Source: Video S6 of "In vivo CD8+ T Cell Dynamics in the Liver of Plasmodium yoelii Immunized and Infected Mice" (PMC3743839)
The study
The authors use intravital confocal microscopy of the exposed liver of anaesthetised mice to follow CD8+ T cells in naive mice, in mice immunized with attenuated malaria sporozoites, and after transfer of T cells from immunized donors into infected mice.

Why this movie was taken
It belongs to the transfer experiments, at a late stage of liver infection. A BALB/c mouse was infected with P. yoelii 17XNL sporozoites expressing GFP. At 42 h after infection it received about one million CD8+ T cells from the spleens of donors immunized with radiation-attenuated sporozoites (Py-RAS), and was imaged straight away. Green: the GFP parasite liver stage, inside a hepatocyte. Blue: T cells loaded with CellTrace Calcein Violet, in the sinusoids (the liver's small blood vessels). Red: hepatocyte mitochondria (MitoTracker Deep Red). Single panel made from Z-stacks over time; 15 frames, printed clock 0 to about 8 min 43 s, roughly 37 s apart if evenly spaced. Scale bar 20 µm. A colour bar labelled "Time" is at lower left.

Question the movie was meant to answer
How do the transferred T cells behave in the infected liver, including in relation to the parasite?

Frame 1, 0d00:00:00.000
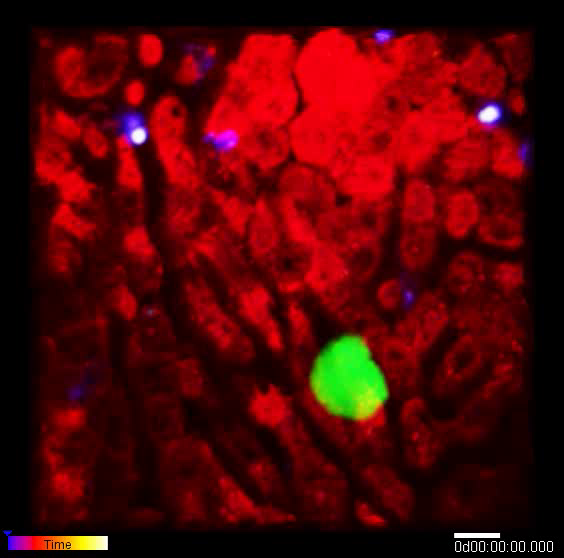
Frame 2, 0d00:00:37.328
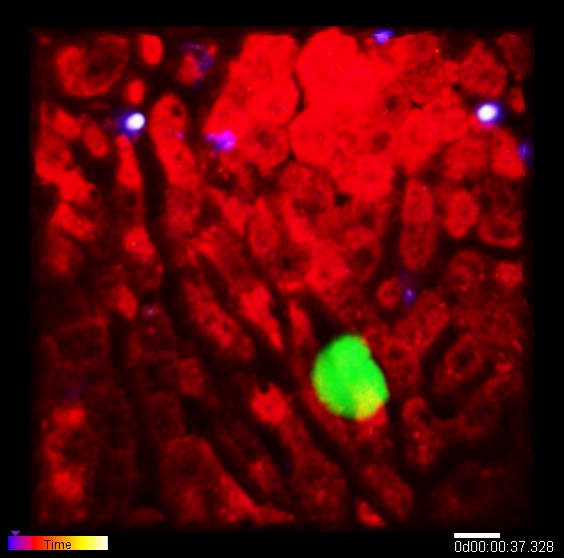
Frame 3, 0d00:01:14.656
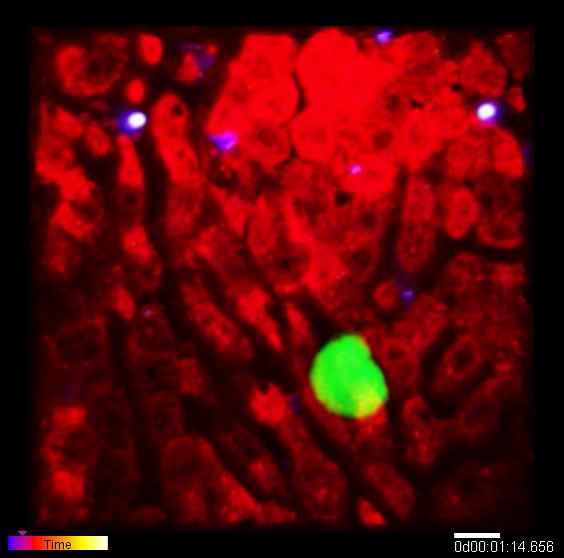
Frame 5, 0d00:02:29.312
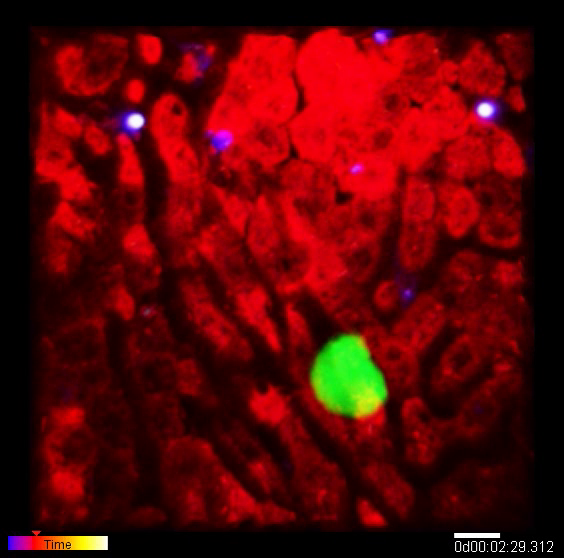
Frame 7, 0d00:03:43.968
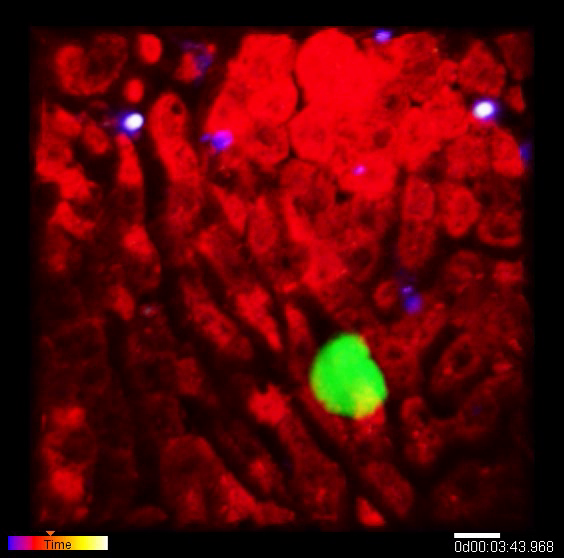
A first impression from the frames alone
Each clear T cell relocation is preceded one frame earlier by a dim Calcein Violet signal near or along the way to the cell's next position. Seen: in frame 1 a dim region lies beside the bright cell, where its body sits in frame 2. In frame 7 a dim body lies about 6-7 µm from where a bright body sits in frame 8. In frame 14 a dim two-lobed streak lies ahead of the bright body, along the route to its frame 15 position. Notes treat these as separate cases, but the repeat suggests one cause. Inference: the T cell jumps during Z-stack acquisition, so some slices record it before the jump and others after it, or in between. Relocation would then be a rapid slip lasting part of one stack, with arrest between slips, and the average speed from 37 s sampling would underestimate the true speed. The two lobes could be two brief stops within one jump. A real dim leading protrusion, or a second weakly loaded cell travelling with the first, would be biologically more surprising. The frame 7 case fits less well, because no bright body is present at the old position.

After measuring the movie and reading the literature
T cells smeared mid-move by slow 3D scans
In three events of one movie a faint or blue-only body marks where an immune cell will be, or nearly be, one frame later; the likeliest but not proven cause is that the cell slipped while the microscope was still collecting its slow 3D stack.

The test that would settle this, which slices and times hold each signal, cannot be run: the movie is a rendered projection. The indirect test I could run supports the idea in 1 of 2 events.

What is seen. A blue body appears at or near a T cell's next position in 2 of 3 within-view steps above 3 µm, and once before a new cell arrives. The upper-left cell moves 6.2 µm between frames 1 and 2, and its new place is already blue in frame 1. A blue-only body in frame 7 lies 5.6 µm from a bright cell that is first seen in frame 8. In frame 14 two lobes lie ahead of a bright cell that by frame 15 has moved 24.2 µm, to within 4.4 µm of the far lobe. A 3.7 µm step, frames 12 to 13, has no separate body ahead, so 'each' fails. The fixed dim spot nearby is another object.

What it probably is. If a cell slips during a stack, its outer slices should be missing from the old place. In event 1 they seem to be: halo signal around the old core is 16.6, against 52.7 to 81.2 in the other 14 frames, with the core equally bright. Another bright cell keeps its halo in frame 1, so compression is not to blame, and neighbouring tissue moved 0.25 px or less. A second cell would not remove the halo; a shape change could.

In event 3 the halo is not depleted (41.6, against 39.9 before and 48.5 after). The near-dark gap argues against a protrusion, and the coincidence of place against a second cell, but four unrelated one-frame bodies elsewhere keep that rival alive. The two lobes do not show two pauses.

Other movies. None of 4 opened shows a clean leading body, a weak test. In S5 a T cell (frame 2) and a parasite (frames 9 and 11 by eye, only 11 by measurement) gain extra lobes, which is an analogy, not a repeat.

What follows. If one cell made the frame 14 pattern, it covered 20.4 µm in under 37 s, at least 33 µm/min, against the paper's mean of 2.44. The paper's text passages, Fig. 4, Fig. 5 and Fig. S1 do not mention this. The nearest paper opened already states that liver CD8 T cells float in rapid displacements and that 30 s sampling is too slow in vessels. I rate the signals a likely scanning artefact that marks ordinary slips; passive or active movement is untested.

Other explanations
1. Second, weakly labelled or out-of-focus cell. Event 1 about 10%: it would not remove the first cell's halo. Event 3 about 27%: not excluded, as no halo is lost and unrelated transients occur; but it must vanish just as the bright cell takes its place. Event 2 about 30%.
2. Dim protrusion or shape change. Event 1 about 13%: the body touches the core, and if the halo is real cytoplasm it could swing round. Event 3 about 5%: near-dark gap, two rounded lobes, 20 µm reach.
3. Tissue motion or breathing: about 2%; neighbouring hepatocytes are still (0.25 px or less).
4. Video blending or compression ghost: about 1-2%. S1 and S3 hold near-duplicate frames, but here the frame 14 lobes lie at places the bright cell does not occupy in frame 15.
5. Two brief stops within one jump: cannot tell. Two slices of a steadily moving cell would also give two lobes.

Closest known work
Nearest, opened: PMC10556561. Same: it says activated CD8 T cells in mouse liver crawl or float with blood flow, making rapid large displacements, and that 30 s imaging was insufficient for movement in vasculature. Differs: its own data are from brain, the liver claim cites work I did not open, and the passages read have no within-stack ghost.
PMC7527534 (opened by keyword): review; effector CD8 T cells dock and crawl in sinusoids, effector memory cells move freely in vessels with transient contacts. Same: intermittent attachment. Differs: no stack smear in the passages read.
PMC9580869 (keyword read returned nothing; abstract only) and PMC3543396 (abstract only; tissue-motion artefacts).
Left as new: only the use of off-centre slices in this one movie to bound a slip's speed. Smear of moving objects in sequential Z-stacks is established knowledge from my own background, not from a paper opened here; 6 searches found no paper on this exact case.

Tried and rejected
Slice depth and scan order from the rendered block's edges: edge steps every 2 px, but halo offsets did not point consistently outward, so no slice count or direction is claimed. Missing-halo test on event 3: no loss; it may be masked by that cell's rising brightness (G 153 to 252), but it counts against. S5 parasite lobe, frame 9: seen by eye, not outside the measured range. Third bright cell as control: steps 1.25 µm or less, no separate body ahead. Repeat search in S1 and S3 was by eye only. No slip-versus-arrest time fraction: too few events.

